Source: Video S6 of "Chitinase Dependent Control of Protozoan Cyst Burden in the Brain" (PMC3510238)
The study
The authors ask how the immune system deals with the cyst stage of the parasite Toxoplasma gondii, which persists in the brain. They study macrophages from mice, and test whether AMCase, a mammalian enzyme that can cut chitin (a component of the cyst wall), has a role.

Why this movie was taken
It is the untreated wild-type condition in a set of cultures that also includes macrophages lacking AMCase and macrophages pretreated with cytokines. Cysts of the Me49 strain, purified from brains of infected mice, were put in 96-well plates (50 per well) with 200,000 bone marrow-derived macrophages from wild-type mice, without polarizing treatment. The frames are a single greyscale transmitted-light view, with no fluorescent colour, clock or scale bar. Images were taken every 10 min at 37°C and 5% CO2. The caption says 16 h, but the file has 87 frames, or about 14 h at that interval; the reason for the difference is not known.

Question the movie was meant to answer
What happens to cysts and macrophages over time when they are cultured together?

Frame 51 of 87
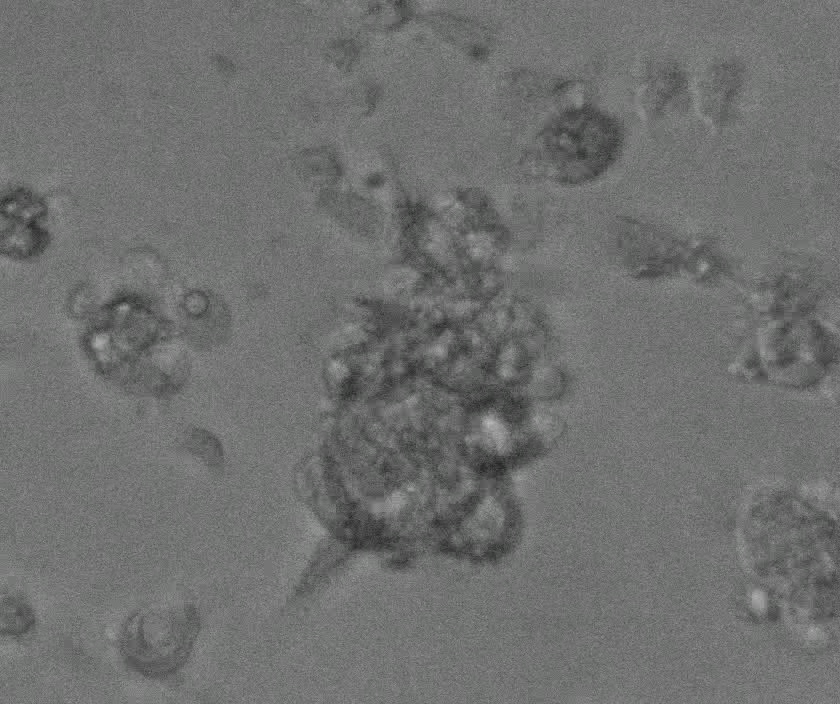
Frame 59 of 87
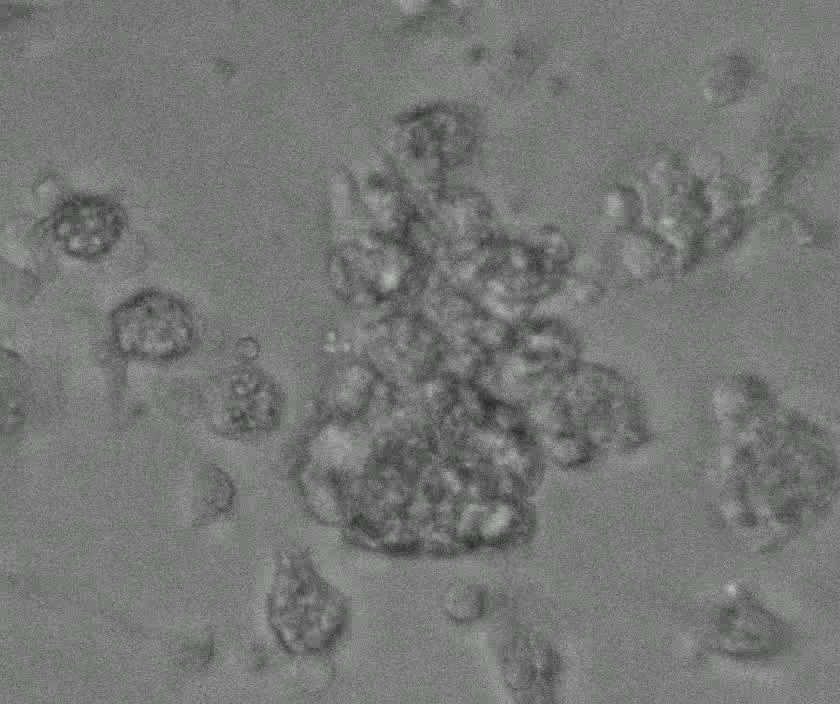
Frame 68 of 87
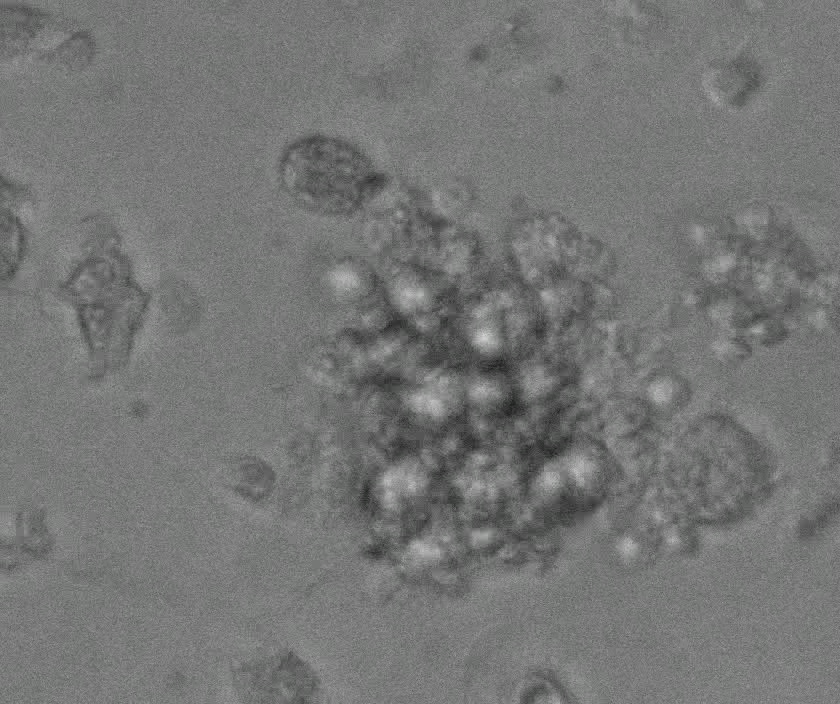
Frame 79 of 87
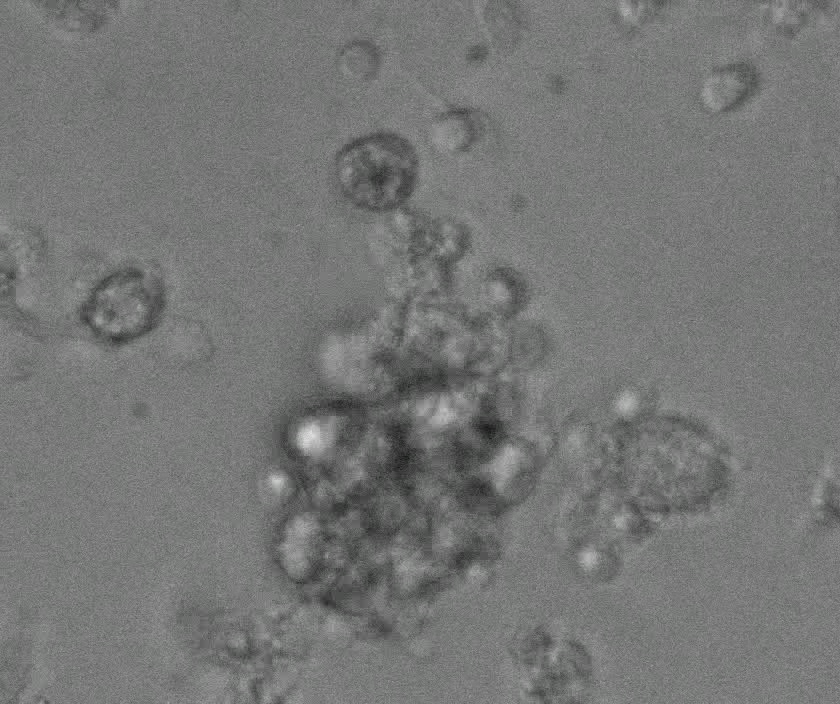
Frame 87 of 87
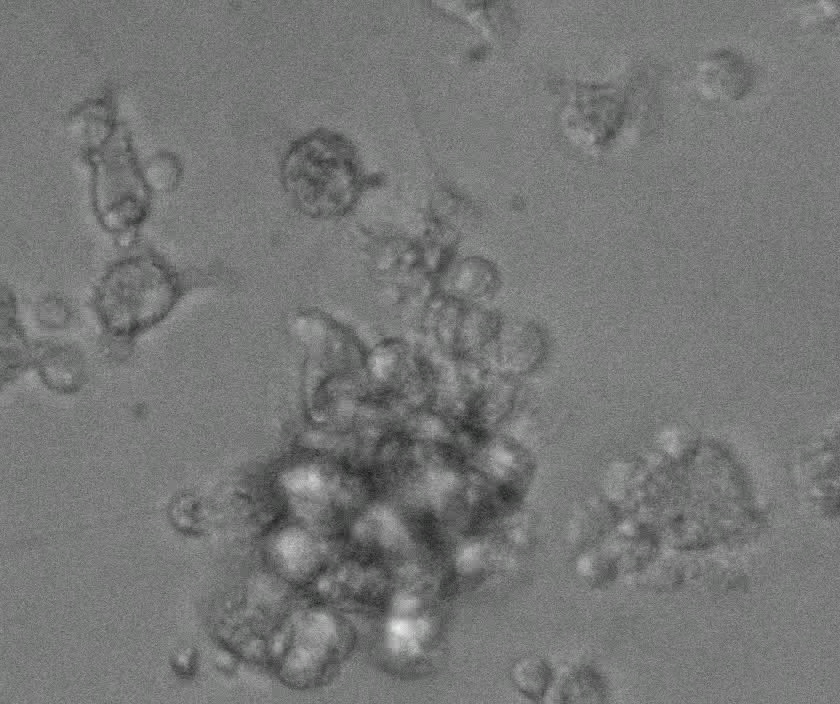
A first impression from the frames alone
The single cyst body is replaced by many rounded lobes in a macrophage mound. Seen: a rimmed body is still traceable at frames 45-51. It is coarse and flat-bottomed at frames 59-64, and is replaced by separate rounded lobes with bright centres by frames 67-69. No single rimmed core returns by frame 87. Inference: the wall probably fails and macrophages may divide the contents among themselves, a collective alternative to engulfing a target too large for one cell. Overlap could still hide an altered cyst.

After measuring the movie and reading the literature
Clustered macrophages break up a parasite cyst
In one culture, a large rimmed parasite cyst surrounded by mouse macrophages stops being recognisable after about ten hours and a heap of macrophage-sized rounded bodies takes its place; this is the cyst destruction the paper set out to show, and a test for macrophages sharing out the parasites came out at chance.

The main interpretive step, macrophages dividing the cyst contents, is not supported by the test available. In S10, with red parasites and green macrophages, only 5 of 37 red patch detections had green more than 1.25 times their surroundings, against 17% of random placements, and medians were equal. Patches recur between frames and widefield images cannot separate inside from above, so this does not exclude sharing-out; it gives no evidence for it. Wall failure in S6 is also untestable directly, since nothing is labelled.

The observation itself stands for this one cyst. A rimmed, granular body is plain early and traceable to about frame 53, becomes a coarse, flat-bottomed mass at 58-64, and is a heap of bright-centred lobes from about frame 66, with no rimmed core afterwards. Lobe contrast rises from 4.8-6.0 up to frame 45 to about 8 at the end, with no such rise in the AMCase-null movie. Frames are not repeated or saturated. Two measures did not help: blob count shows no lasting step, and a circular-rim score falls little and fails on S7. Similar bright cells lie beside the intact cyst, so the lobes are most simply macrophages.

Break-up occurs in 3 of 3 wild-type macrophage movies opened (S6, S4, S10) and in 0 of 3 controls (S7, S11, S2), one field each. In S10 summed red falls about 80% between frames 7 and 15 while one body becomes several patches; S11 stays one body. Against a clean reading, S10 red had already fallen 45% between frames 1 and 3 while still whole. Loss of the cyst by lysis is likely (about 80%); a cyst hidden under the mound remains possible.

The paper reports this event as its result, citing this video: clusters pull at and lyse cysts, in about 10 h for wild-type macrophages. Figs 4C and 5B show the lobed clump and scattered red pieces. Fig S7, however, plots C57Bl/6 survival at about 15.5 h, so the time match is not firm. Fig S3's legend has bradyzoites moving 'towards or into' a macrophage in brain, and PMC7159899 says many bradyzoites of destroyed cysts lie within phagocytes after CD8 T-cell attack.

Nothing new is demonstrated. Open questions are how many macrophages hold parasites, by uptake or infection, and whether those parasites live; confocal imaging with a wall label would address the first.

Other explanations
1. An intact or altered cyst hidden under the mound (about 15% in S6). For: single-plane, unlabelled, bright out-of-focus cells on top; Fig S7 says many C57Bl/6 cultures keep cysts to near 16 h. Against: no dark granular core or rim reappears in the last 20 frames, though S7's cyst stays visible in a crowd of cells; S10's labelled cyst does disperse.

2. The lobes are rounded macrophages without parasites, and parasites are dead, diluted or gone (about 50%, compatible with lysis). For: identical bright cells beside the intact cyst; chance-level overlap of red patches with green; large loss of red. Against: red patches persist to frame 30.

3. Lobes are pieces of cyst pulled off with wall (about 5%). Tugging and deformation are seen; no lobe was traced from the cyst.

4. Parasites infecting macrophages rather than being engulfed. Not separable here.

5. Focus drift, bleaching or repeated frames as the whole explanation. Not supported, though an early fall of red in S10 remains unexplained.

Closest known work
Nearest opened: PMC3510238 (source) - same assay and same movie; reports macrophage- and AMCase-dependent lysis. Not quantified there: where the parasites go.

- PMC7159899 (passages read): states that microglia and macrophages accumulate around and within deteriorating cysts and destroy them, and that many bradyzoites of destroyed cysts were located within these phagocytes, citing Tiwari 2019. Same: collective clearance with parasites inside phagocytes. Differs: in mouse brain, started by CD8 T cells and perforin.
- PMC6698940 (Tiwari 2019) and PMC2843452: tried, not in the open collection.
- PMC4878183 (passages read): macrophages digest dead adipocytes too large to phagocytose outside the cell and take up fragments. Same principle; different target.
- PMC4882154 (passages read): cyst rupture frequent in rat brain; no live clustering.

Left as new: nothing demonstrated. Only an untested possibility remains, sharing-out without T cells in culture.

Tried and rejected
- Bright-blob count: no lasting step.
- Circular-rim score: small late fall, not valid across movies.
- Whole-field shift estimates: cells dominate, unreliable.
- Red-green pixel correlation in S10: -0.55 to +0.58, no consistent sign.
- Patch-versus-ring green with random placements, 37 detections in frames 11-30: 20 of 37 below 1, 5 above 1.25, indistinguishable from chance.
- My earlier statement that one patch stayed over one green cell to frame 29 is withdrawn: the frame 29 patch is at a different place (210,247 against 163,183 at frame 23).
- S7 has doubled, blocky compression texture, so no fine rim comparison with S6.

